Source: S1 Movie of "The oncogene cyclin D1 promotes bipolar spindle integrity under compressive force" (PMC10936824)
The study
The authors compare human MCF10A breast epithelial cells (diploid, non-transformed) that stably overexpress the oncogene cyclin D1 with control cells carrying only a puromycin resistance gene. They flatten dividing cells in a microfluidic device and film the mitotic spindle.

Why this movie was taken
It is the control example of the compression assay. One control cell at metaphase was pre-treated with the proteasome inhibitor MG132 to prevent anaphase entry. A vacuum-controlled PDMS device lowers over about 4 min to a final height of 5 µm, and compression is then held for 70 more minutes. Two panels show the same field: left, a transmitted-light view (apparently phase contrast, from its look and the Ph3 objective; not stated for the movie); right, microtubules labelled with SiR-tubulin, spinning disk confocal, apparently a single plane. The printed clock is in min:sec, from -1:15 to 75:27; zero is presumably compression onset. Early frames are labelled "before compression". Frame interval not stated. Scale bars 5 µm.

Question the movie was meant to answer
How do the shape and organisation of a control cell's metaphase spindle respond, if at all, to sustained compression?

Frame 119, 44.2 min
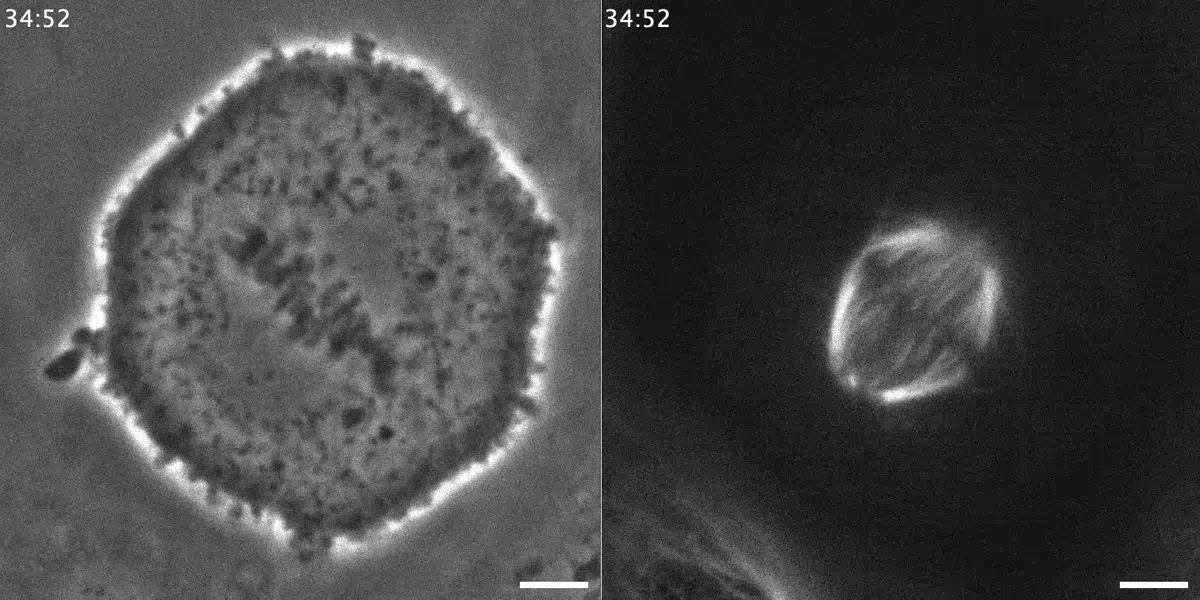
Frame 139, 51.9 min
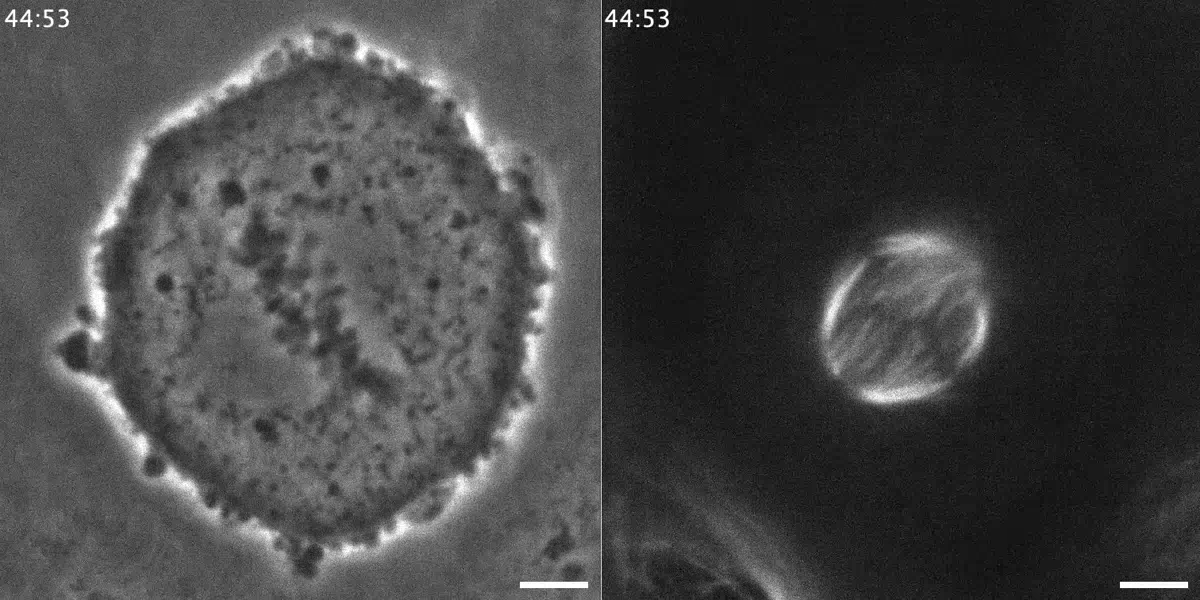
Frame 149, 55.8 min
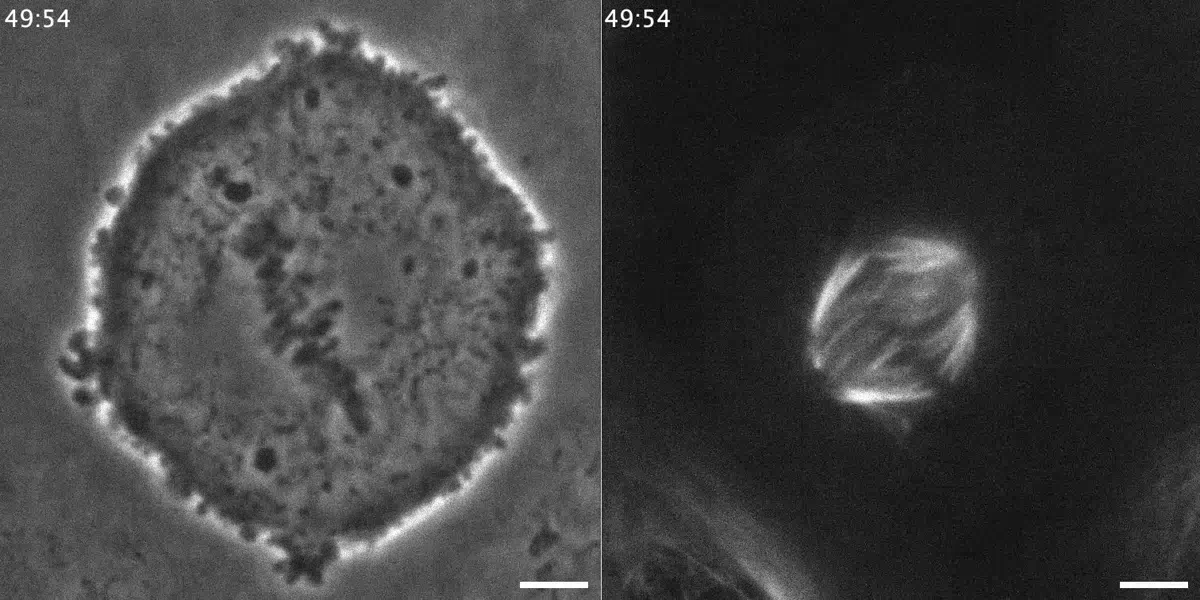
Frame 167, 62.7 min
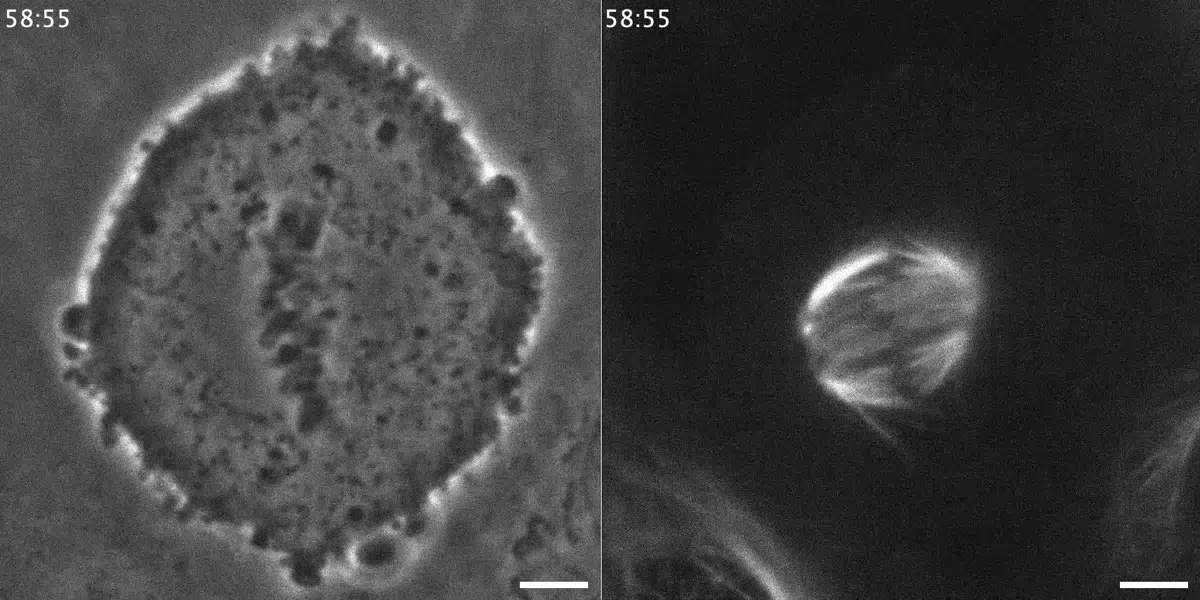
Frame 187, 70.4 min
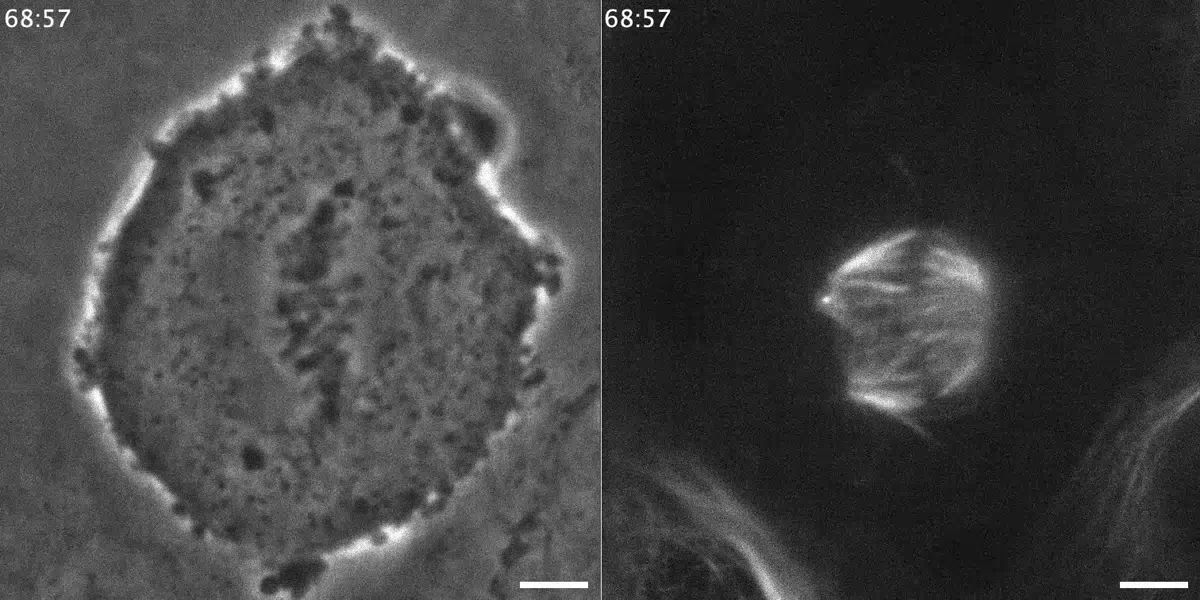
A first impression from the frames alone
One pole splits late into two unequal foci, only one carrying a bright SiR-tubulin spot. Seen: the flanking bundles at this pole separate from about 30:52. By 72:27-75:27 each gathers its own fan of fibres, with a compact bright spot at only one focus. Known: centriole disengagement would give each focus a centrosome, whereas pericentriolar material fragmentation or loss of minus-end crosslinking can give a focus without centrioles. Inference: the unequal spots favour an acentriolar second focus, but a single optical plane could hide a second spot.

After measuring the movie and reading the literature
Fractured spindle pole leaves centriole-like spot behind
When one squeezed control cell's spindle pole broke in two, a pair of tubulin dots that was already there (probably the two centrioles) stayed with one piece, while no equally bright dot was seen in the other piece in the single plane filmed.

What could not be tested comes first: there is no centriole marker, no z-stack through the split and no uncompressed MG132 control. The mechanism is therefore inferred, from one cell.

The split is real and is the event the movie was published to show. Fig 3A is this cell with both fractured poles arrowed; 47.4% of 57 control spindles fractured. The open part is the asymmetry: a bright tubulin spot at one focus only.

That asymmetry is in the pixels. In the last 20 frames the spot scores 25-35 and nothing in the second focus exceeds 13. Equal spots added there by computer stood out in 98% of trials, half-bright ones in 58%, quarter-bright ones in 7%. So an equal in-focus spot is absent; a dim or out-of-plane one could be missed. The opposite, unfractured pole also shows no spot, so absence alone proves nothing.

The first reader's timing needs correcting. The spot tracks back to about 28 min, less surely to soon after compression. In 57 of 67 frames from 105 to 171 it fits as two dots, median 0.50 µm apart; single synthetic spots pass the same criterion in 2 of 44 and true pairs in 37 of 44. This resembles the centrin pairs at control poles in Fig 1B. The lower fibres draw away meanwhile: 1.6 µm at frame 110, 4.6 at 170, 9.1 at 195. Against the reading, 0 of 10 late frames show a pair. A pair turned end-on would explain that, and the spot brightens, but loss of one centriole from the plane would too.

S3, the other fractured control, agrees only in part: doublets mark its intact pole and one fragment, but its other fragment is less sharp in all seven frames measured, so the missing spot there is no test. S2 did not fracture. Clean replicates: none.

Best reading, about 65%: kinetochore fibres tore away from an intact centrosome and refocused without centrioles, in line with the authors' wording that fibres detach from the original pole. Disengagement with one centriole lost from view is the main rival, about 22%. Torn pericentriolar material and crosslinked minus ends cannot be told apart here.

The paper shows the split but not the centriole content of fragments; Figs 1-3 and the blot supplement were viewed. Acentriolar poles beside normal paired centrioles are already known in CENP-W-depleted HeLa, and acentriolar foci in Myo10-depleted HeLa. What is left is a lead in one compressed cell. The authors' end-point z-stacks could be scored for which fragment keeps the doublet, and centrin staining would settle it.

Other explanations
(a) Disengagement, with one centriole going to the second focus or out of plane: about 22%. For: pair becomes single at about frames 177-183, 0 of 10 late frames pass. Against: the gap had reached 4.6-4.9 µm at frames 170-175 while lobes were still about 0.4 µm apart; no lobe is seen crossing the gap; spot amplitude rises rather than halves, as for a pair turned end-on, though focus could do this and integrated flux was inconclusive. Disengagement in delayed mitosis needs APC/C and separase, which proteasome block should hinder (established knowledge).
(b) Second focus organised by a torn piece of pericentriolar material rather than crosslinked minus ends: a sub-version of the best explanation, not separable with tubulin.
(c) Clustered extra centrosome: about 4%. Only 1.3% of control bipolar spindles have extra centrioles.
(d) Foci still joined out of plane: about 6%. Gap exceeds 8 µm in a cell flattened to about 5 µm, but a faint strand runs between the foci at frames 194-200.
(e) Dye or tubulin aggregate: about 3%. Persistent, at the pole, paired; doublets also at S3 poles.

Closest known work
Nearest: PMC4198083 (opened). CENP-W-depleted HeLa; bipolar spindles fragment, and 30-35% of cells with supernumerary poles have acentriolar fragments plus poles with normal paired centrioles. Same proposed end state and a mechanical reading; differs in trigger (depletion, not compression), cells and real centrin staining.
PMC12121739 (opened): Myo10-depleted HeLa with two centrosomes; acentriolar foci alone account for 88.7% of multipolar cases, called force-dependent PCM fragmentation. No compression.
PMC5474744 (opened): mitotic delay in RPE1 gives disengagement and acentriolar PCM fragments, requiring APC/C and separase.
PMC7063569 (opened): MCF10A under stiff gel fracture to tripolar; no centriole passages found by my search words.
PMC7423972 (opened): review of pole splitting in confinement; cites Tse 2012 and Lancaster 2013, which I did not open.
PMC10936824 (source, opened): same cell and split, nothing on the spot.
PMC6073210 (search result only): ADD1 loss causes centriole splitting, the rival mechanism.
Left as new: only a live, unlabelled-centriole hint that in one compression-fractured pole the pair stays with one fragment.

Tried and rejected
Frame repetition or splicing after compression: none. Saturation: negligible. Spot created by the split: rejected by back-tracking. Two lobes as a fitting artefact: tested with single-spot null, 2 of 44 against 57 of 67. Late fitted separations of 0.7-0.8 µm as real pulling apart of centrioles: rejected, the single-spot null gives the same. Spot flux as a one-versus-two-centriole test: inconclusive. Absence of a spot as proof of an acentriolar focus: rejected, intact opposite pole lacks one too. S3 right fragment as replicate: rejected, less sharp in 7 of 7 frames. Bundle gap at frame 200: discarded.

